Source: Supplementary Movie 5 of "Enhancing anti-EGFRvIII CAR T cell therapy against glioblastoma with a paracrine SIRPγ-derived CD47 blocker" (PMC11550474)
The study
The authors engineer human CAR T cells against EGFRvIII, a tumour-specific antigen of glioblastoma, some of which also secrete SGRP, a protein that binds and blocks CD47. They test these cells in culture and in mouse tumour models.

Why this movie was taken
It is one of a set of co-culture time-lapses pairing target cells with different CAR T cells. Here the tumour cells are U251, a human glioblastoma line sorted for cells lacking EGFRvIII. The T cells carry an anti-CD19 CAR without SGRP, used as the control CAR in glioblastoma experiments. Tumour cells express nuclear-restricted EGFP (green), a viability reporter; CAR T cells express mCherry (red). Single panel: brightfield overlaid with both fluorescence channels, 10X objective, Incucyte. Tumour cells were seeded 24 h before T cells were added. Images were taken every 4 h over 72 h of co-culture. The T cell to tumour cell ratio in this movie is not stated (1:1 in the related figure). No clock or scale bar is visible.

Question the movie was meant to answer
How do the number and appearance of the green tumour cells and the red T cells change over time in co-culture?

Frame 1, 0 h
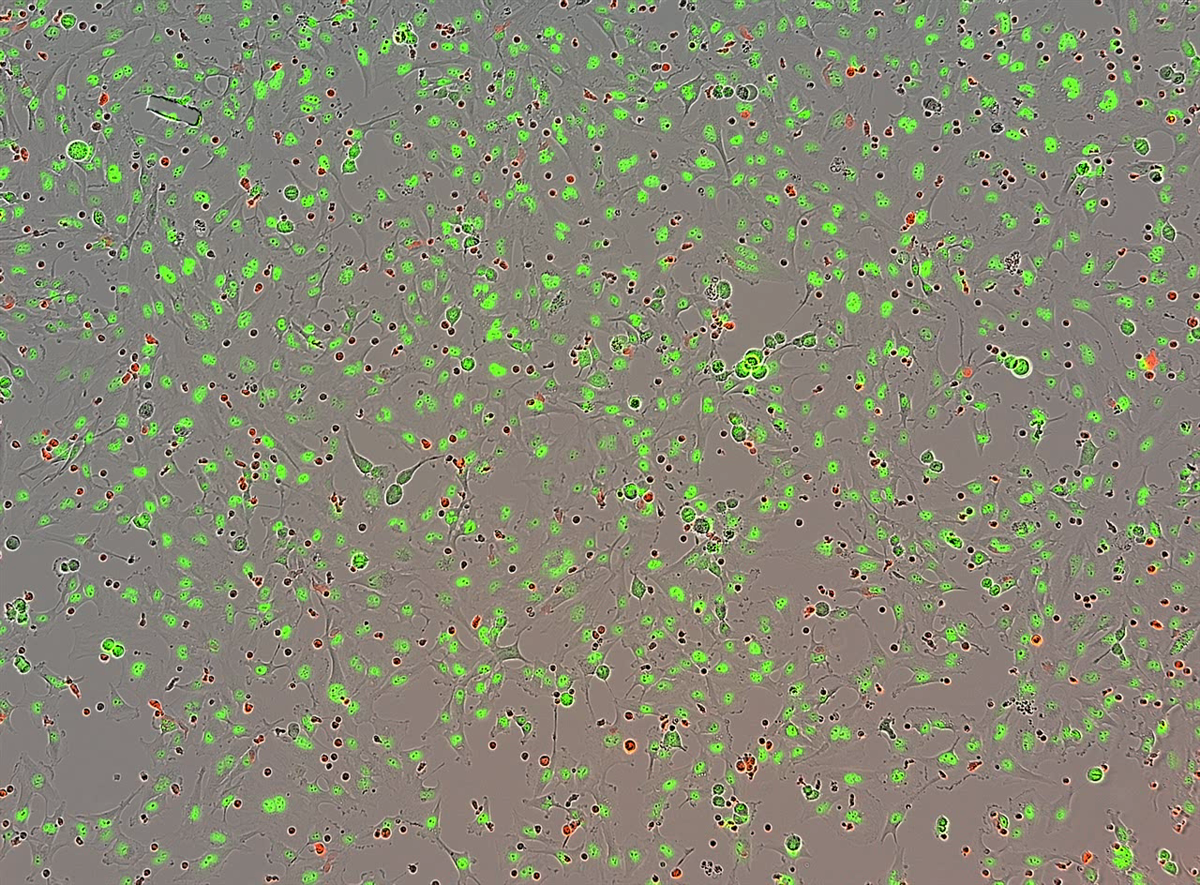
U251 glioblastoma cells adhere, spread and divide as a loose sheet, and the T cells now settling among them should have little to recognise through their CAR. A CAR couples an antibody-derived binding domain to T-cell signalling domains. When it engages antigen, T cells typically stop, form a synapse, release perforin and granzymes, secrete cytokines and proliferate. CD19 is a B-lineage protein not expected on glioma cells, and these T cells secrete no SGRP, so the co-culture tests what remains without CAR antigen: tumour growth, T-cell persistence and any background killing, for example by native T-cell receptors reacting to foreign HLA.

At the start the tumour population looks largely viable. Most cells are flat with long processes, and their nuclei retain EGFP, with darker spots that are probably nucleoli; cell-free gaps leave room to grow. A minority are rounded, singly or in clusters, and could be dividing, poorly attached or dying; a few granular, dim bodies look more like dying cells. The T cells are small, mostly round and dispersed singly or in small groups, without the large clusters often seen after strong activation. Their mCherry varies widely, and many small round cells show little, so mCherry alone probably undercounts them. Contacts with tumour cells could simply reflect settling.

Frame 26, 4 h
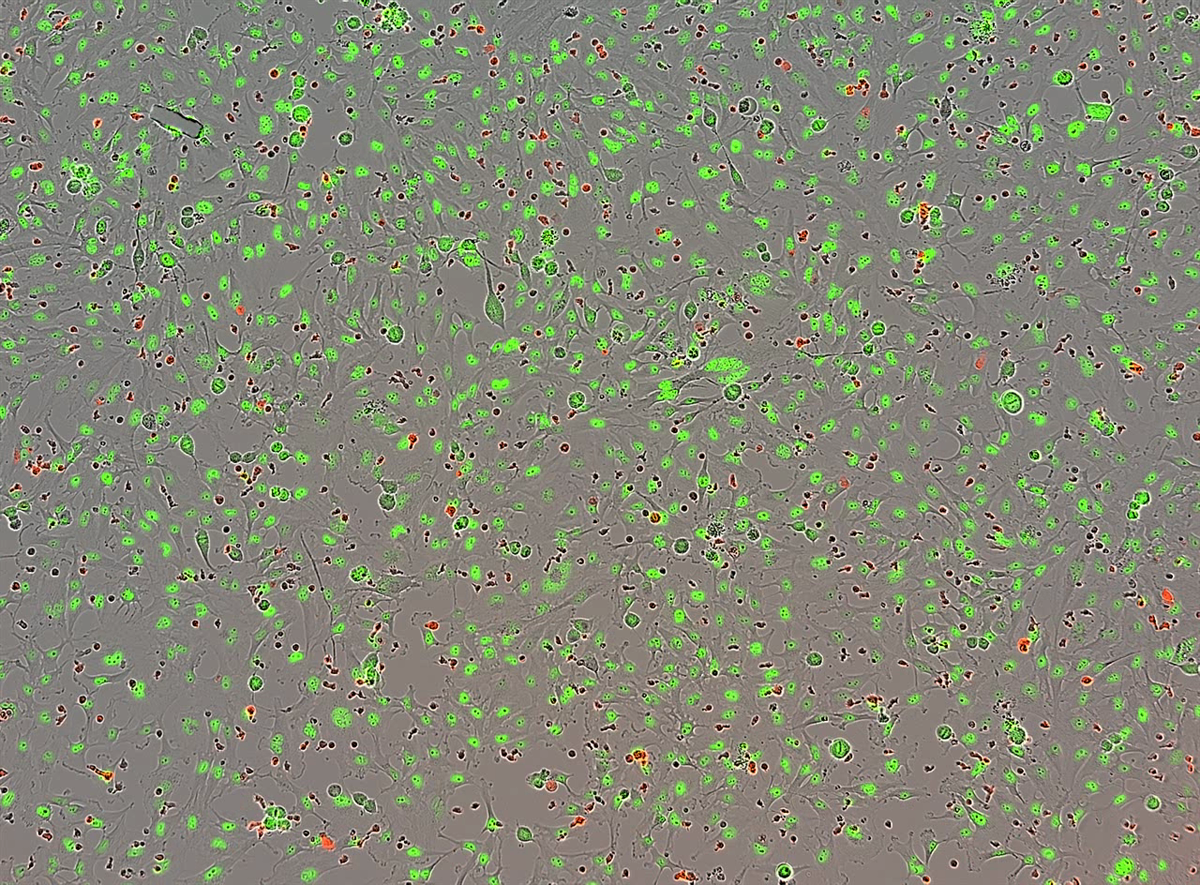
The glioblastoma sheet is gaining ground and rearranging, and an abnormal division or fusion appears to have produced a giant cell. Near the centre, a knot of three or four bright rounded cells beside a cell-free gap is gone, and a broad, flat cell with two large groups of EGFP-positive nuclei now lies close by, where no such cell lay at 0 h. The knot probably respread as one multinucleated cell, as happens when cytokinesis fails, though 4 h sampling cannot trace it and another cell could have moved in. Most other U251 cells remain flat with EGFP in their nuclei, and rounded pairs fit recent division. A few blebbed, granular cells look apoptotic, but such cells were present at the start, so they do not show CAR-driven killing.

Many T cells that were round are now elongated or irregular, as T cells become when they polarise and crawl. This probably reflects settling and searching, since motility does not require CAR antigen. They still form only small groups, without large activation-type clusters. A few mCherry–EGFP overlaps next to tumour cells could be contact or simple stacking.

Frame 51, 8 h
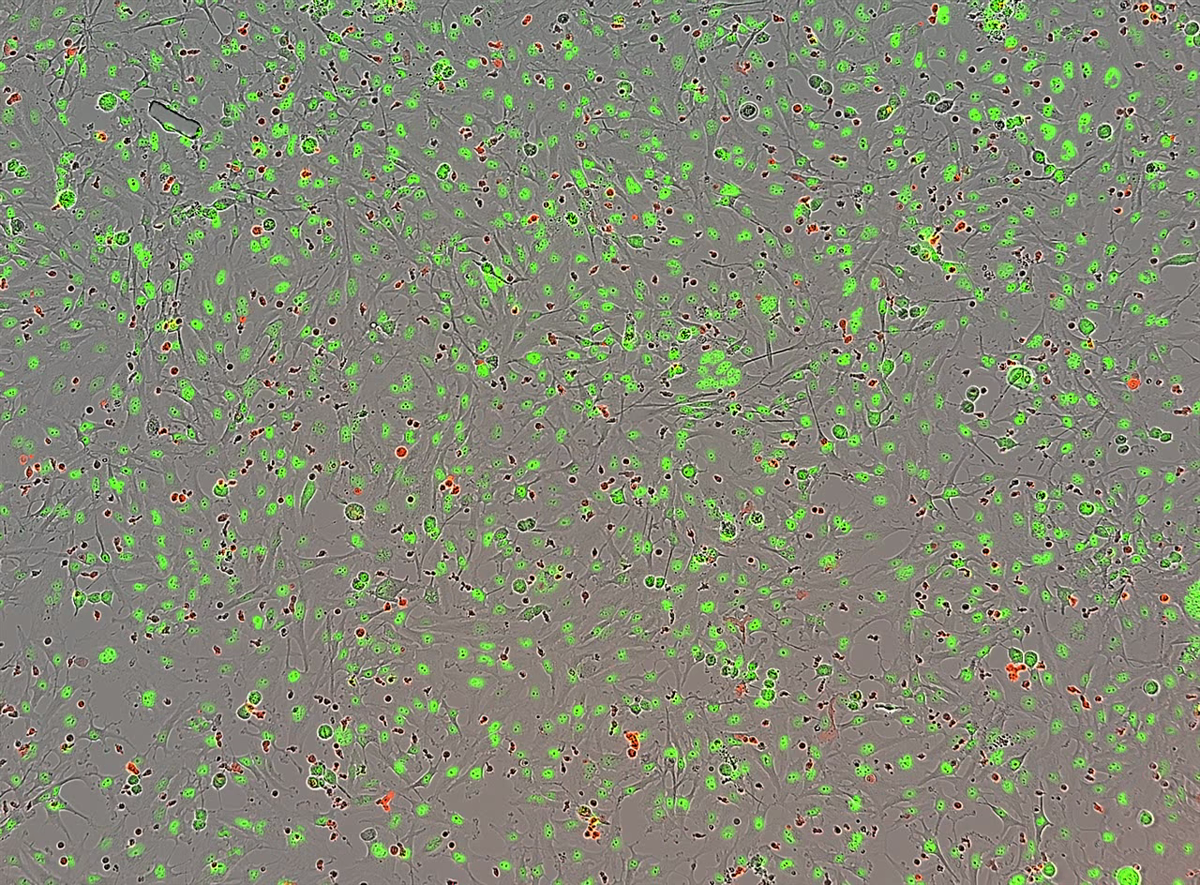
The U251 population is expanding into open space despite the T cells among it, with about a quarter more EGFP-positive nuclei than at 0 h: processes are longer and more interwoven, and several gaps have narrowed. Some rounded tumour cells show EGFP throughout the cell body with a dark central bar. This fits mitosis, when nuclear envelope breakdown releases EGFP and the aligned chromosomes exclude it, so rounding here is partly division rather than injury. One very large cell toward the right that had such a bar at 4 h is still rounded, but its bar now has several arms. This fits a multipolar, abnormal mitosis. The flat giant near the centre has spread its two groups of nuclei into a rosette, so it is alive and moving its nuclei.

The T cells remain scattered, a mix of round and elongated forms, without clear expansion. A group of tumour cells touching mCherry-positive cells at 4 h still appears EGFP-positive with T cells beside it, so contact has not produced obvious killing there. Sparse granular, dying cells persist without a clear field-wide increase, consistent with little CAR-driven cytotoxicity so far.

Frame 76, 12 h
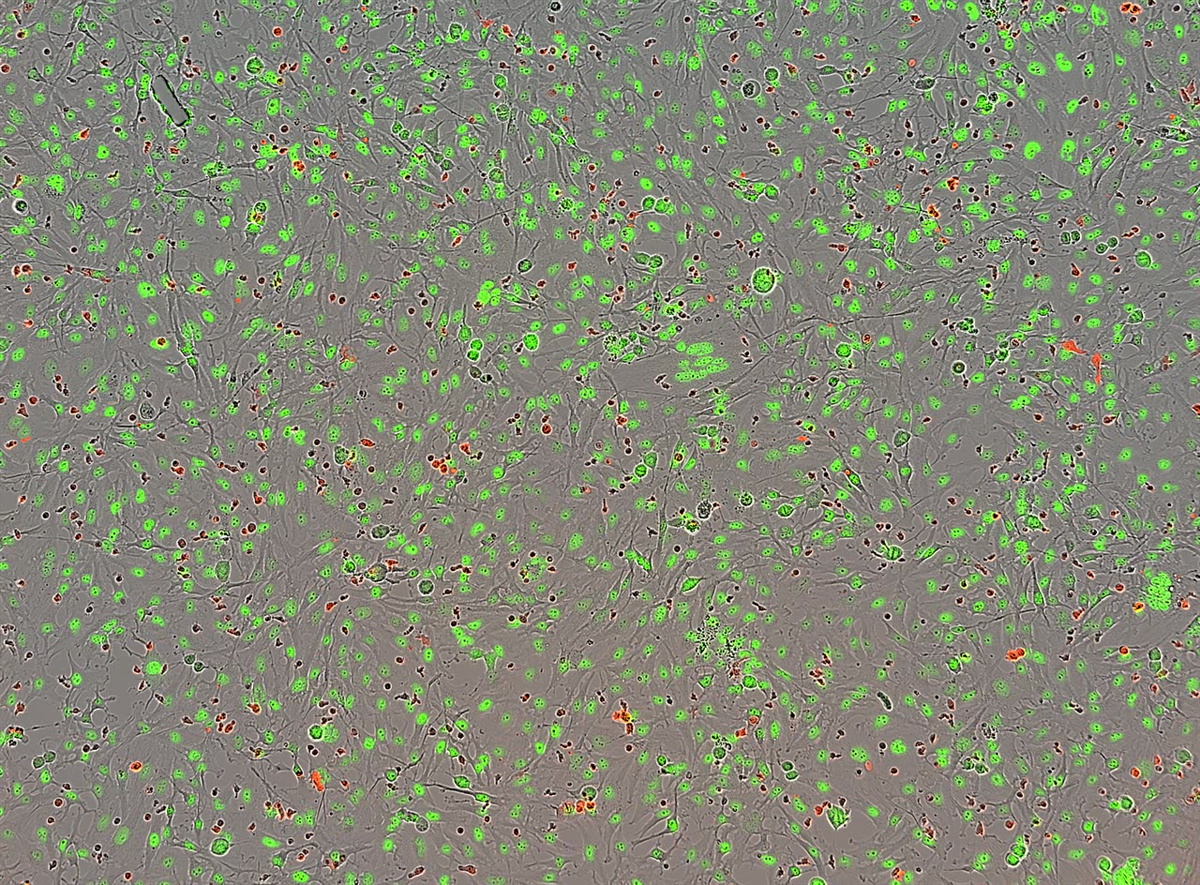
The U251 population keeps growing and dividing among T cells that show no clear sign of CAR activation. EGFP-positive nuclei remain abundant, and processes bridge more of the remaining gaps. The very large round cell with the many-armed bar at 8 h is no longer rounded, and flat cells with EGFP nuclei occupy its place. It probably respread or divided, although death or detachment in the 4 h gap cannot be excluded. The flat giant near the centre has shifted its nuclei from a rosette into parallel rows, so it is alive and reorganising, probably by cytoskeletal positioning. Just beyond it, another large cell is now a refractile sphere with EGFP through its body, in an area where a flat cell with lobed nuclei lay at 8 h; it has probably entered mitosis.

Tumour cells in the contacted group now look flatter and still carry EGFP, with T cells beside them, which argues against efficient killing there. Elsewhere, a group of rounded cells has given way to a granular, fragmented patch, a probable local death; adjacent T cells do not prove they caused it.

T cells remain dispersed, without obvious expansion. A few large, stretched mCherry-positive shapes could be spread T cells, small groups or other labelled cells.

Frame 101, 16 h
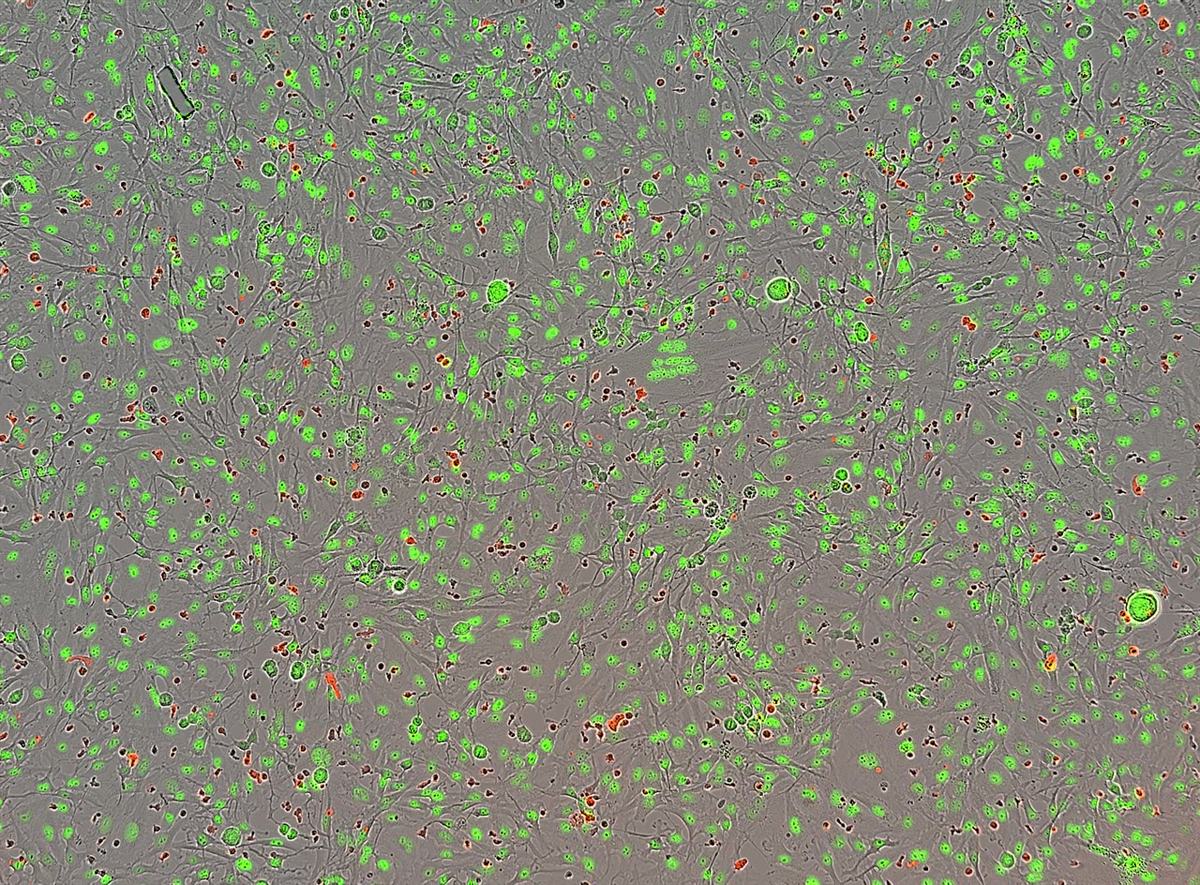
The U251 population is still expanding and cycling, and its multinucleated giant cells now appear to be trying to divide. Two flat cells with clustered nuclei, one left of centre and one near the right edge, have been replaced by giant spheres with EGFP through much of the body. This fits mitotic rounding with nuclear envelope breakdown, although detachment or early death could look similar. Another large round cell has stayed rounded across both frames, perhaps a slow mitosis with too many chromosomes to align. The giant cell with rows of nuclei remains flat and EGFP-positive.

Where the fragmented patch lay at 12 h, flat cells with EGFP nuclei are now visible, so that loss did not spread. T cells touch the giant sphere on the right, which still holds strong EGFP; contact alone does not show attack.

T cells remain scattered, without clear expansion. The pair of stretched mCherry shapes is gone and others appear elsewhere, consistent with movement or shape change.

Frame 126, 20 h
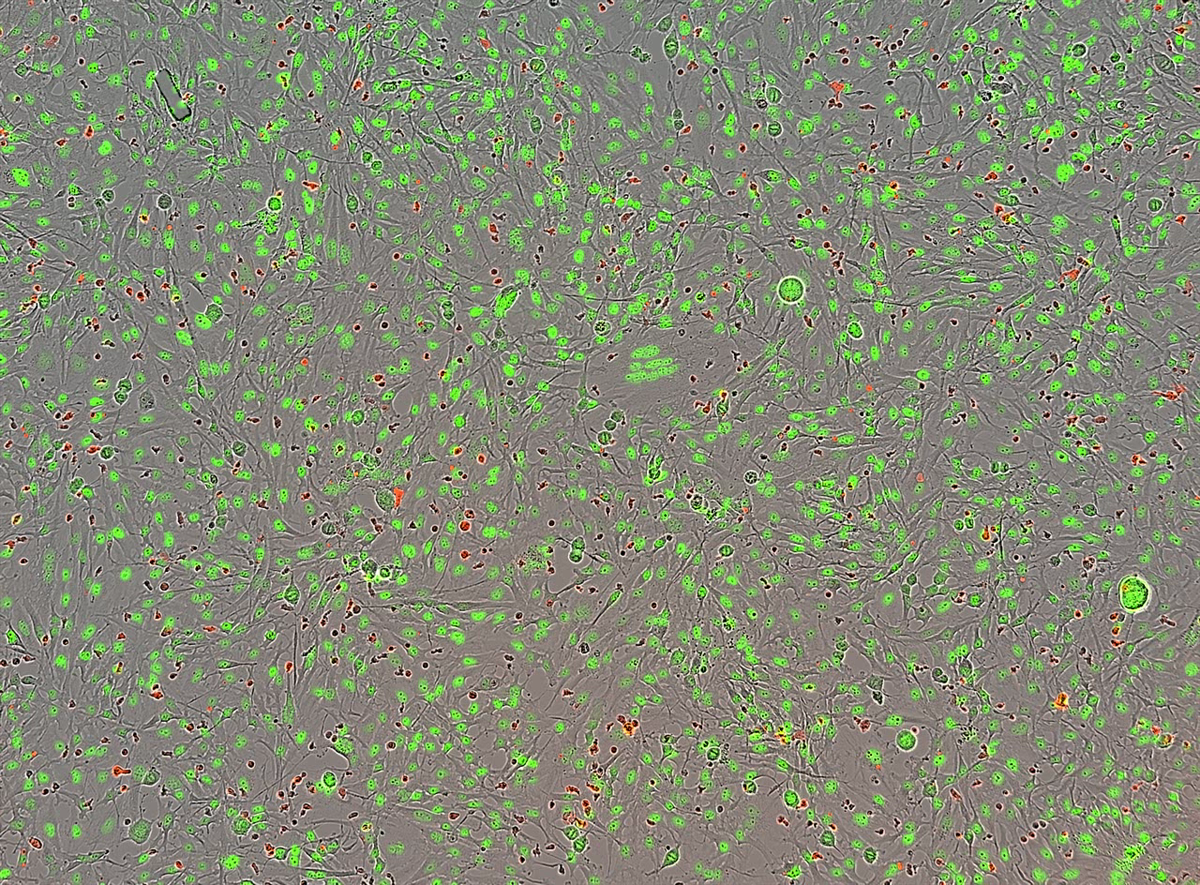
The U251 population is still filling the dish and cycling while the T cells persist without taking it over. Tumour processes form denser, more parallel streams, especially to the right of the giant cell with rows of nuclei, as crowded spindle-shaped glioma cells tend to do. New rounded cells with a dark central bar and closely apposed pairs fit metaphase and recent division.

The giant spheres now diverge. The one left of centre has lost its round outline and become a single elongated, EGFP-bright, lobed body in the same place. This looks like mitotic exit without division, with nuclear envelopes re-forming around scattered chromosomes, although early death could look similar. The central sphere has stayed rounded over three frames, at least 8 h, and the right-hand one over two. Both keep strong EGFP, fitting prolonged mitosis, probably from too many chromosomes to align, although slow death remains possible.

A few granular tumour cells persist in a small cluster without spreading. T cells are repositioned but still scattered, with no clear expansion or large clusters, consistent with little CAR stimulation.

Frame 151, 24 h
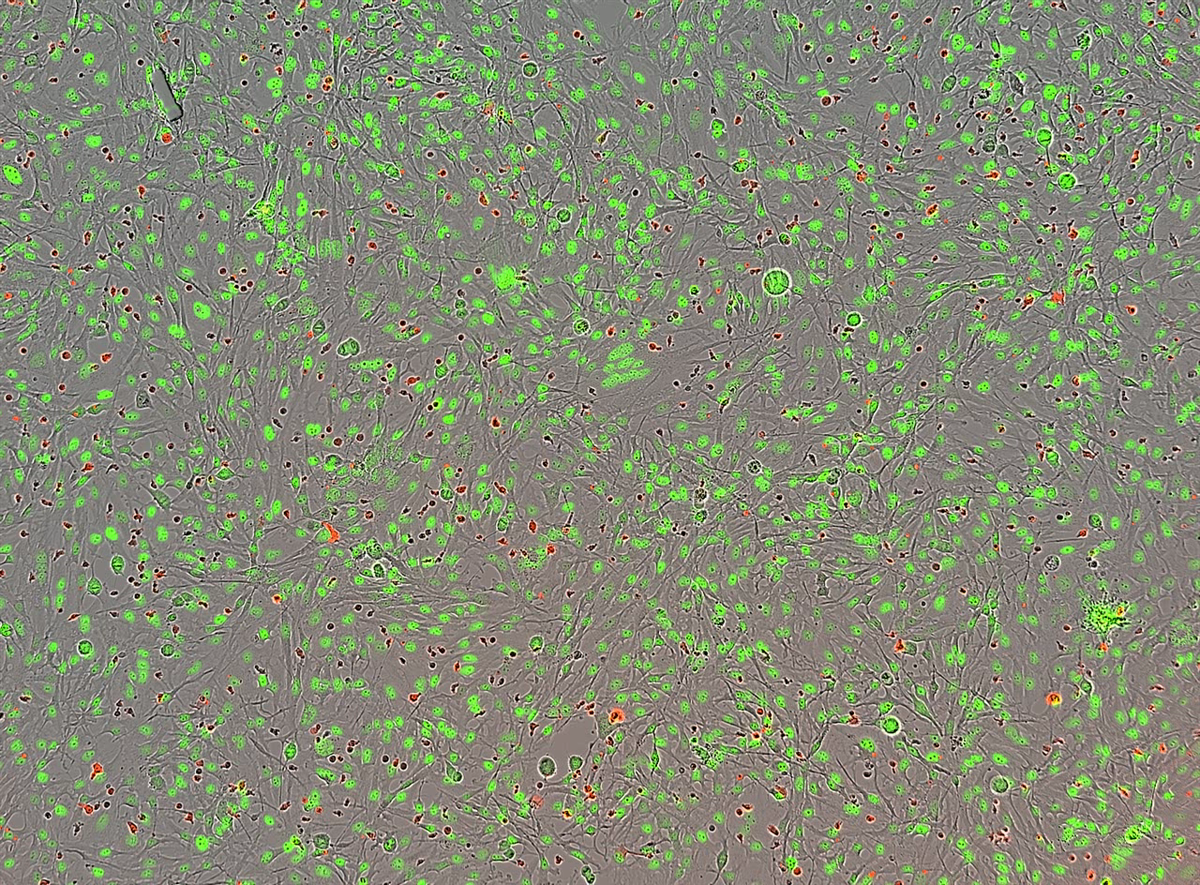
The U251 population is still dividing and crowding its remaining space, and two giant cells are now leaving prolonged rounding without dividing cleanly. The right-hand sphere, rounded at 16 and 20 h, is now an irregular, granular EGFP-positive patch with a ragged edge. This could be death with fragmentation, or mitotic slippage, in which a cell exits mitosis without dividing and respreads with many small nuclei. T cells lie beside it, but its long abnormal rounding offers an explanation without T-cell attack. The giant left of centre has flattened further into one broad EGFP-bright cluster with fuzzy edges, which strengthens slippage for that cell; a T cell touches it without obvious loss of EGFP.

The central sphere has stayed rounded for at least 12 h and now shows dark internal bands, probably chromosome masses excluding EGFP. The flat giant cell keeps its rows of nuclei. Below it, a rounded pair and a neighbour with a metaphase-like bar have given way to spread cells, fitting completed divisions.

T cells remain dispersed and have moved, without obvious expansion. Two larger mCherry-bright bodies could be enlarged cells or tight groups, too few to suggest widespread activation.

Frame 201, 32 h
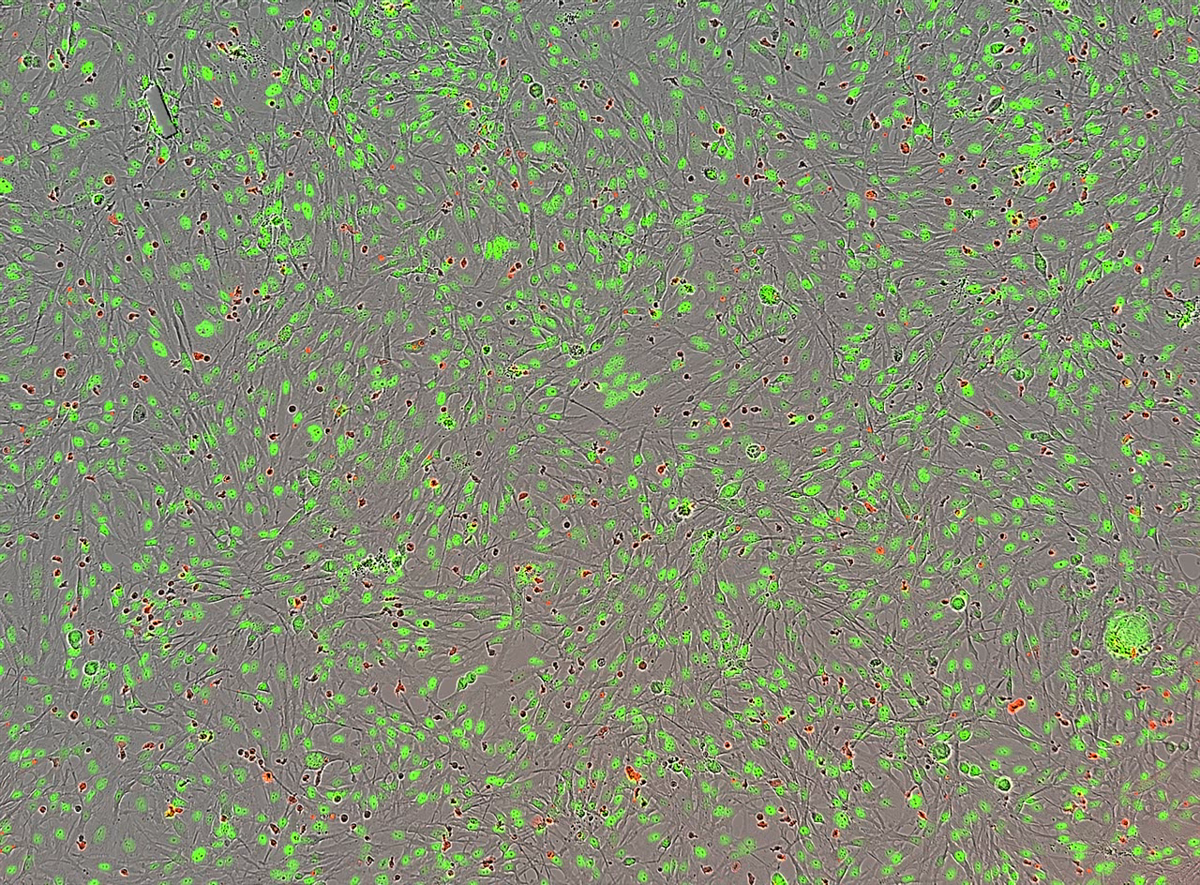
The glioblastoma sheet keeps closing its gaps, while its giant cells now appear to leave prolonged mitosis without dividing. The right-hand giant, a ragged patch at 24 h, had become a broad disc packed with many small EGFP-positive bodies by 28 h and still holds that form at 32 h. This favours mitotic slippage over the fragmentation I also considered: nuclear envelopes probably re-formed around scattered chromosome groups and re-imported EGFP. The central giant was still rounded at 28 h, at least 16 h in all, but by 32 h has lost its rounded, refractile edge and become a lobed EGFP-positive cluster, probably the same exit, though early death is possible. The flat giant cell keeps its grouped nuclei.

Elsewhere, the gap low in the sheet has filled with spread cells, and streams are more continuous. T cells remain mostly scattered; one loose group toward the left could reflect migration or limited proliferation. Small granular patches persist without spreading, so background killing still looks minor.

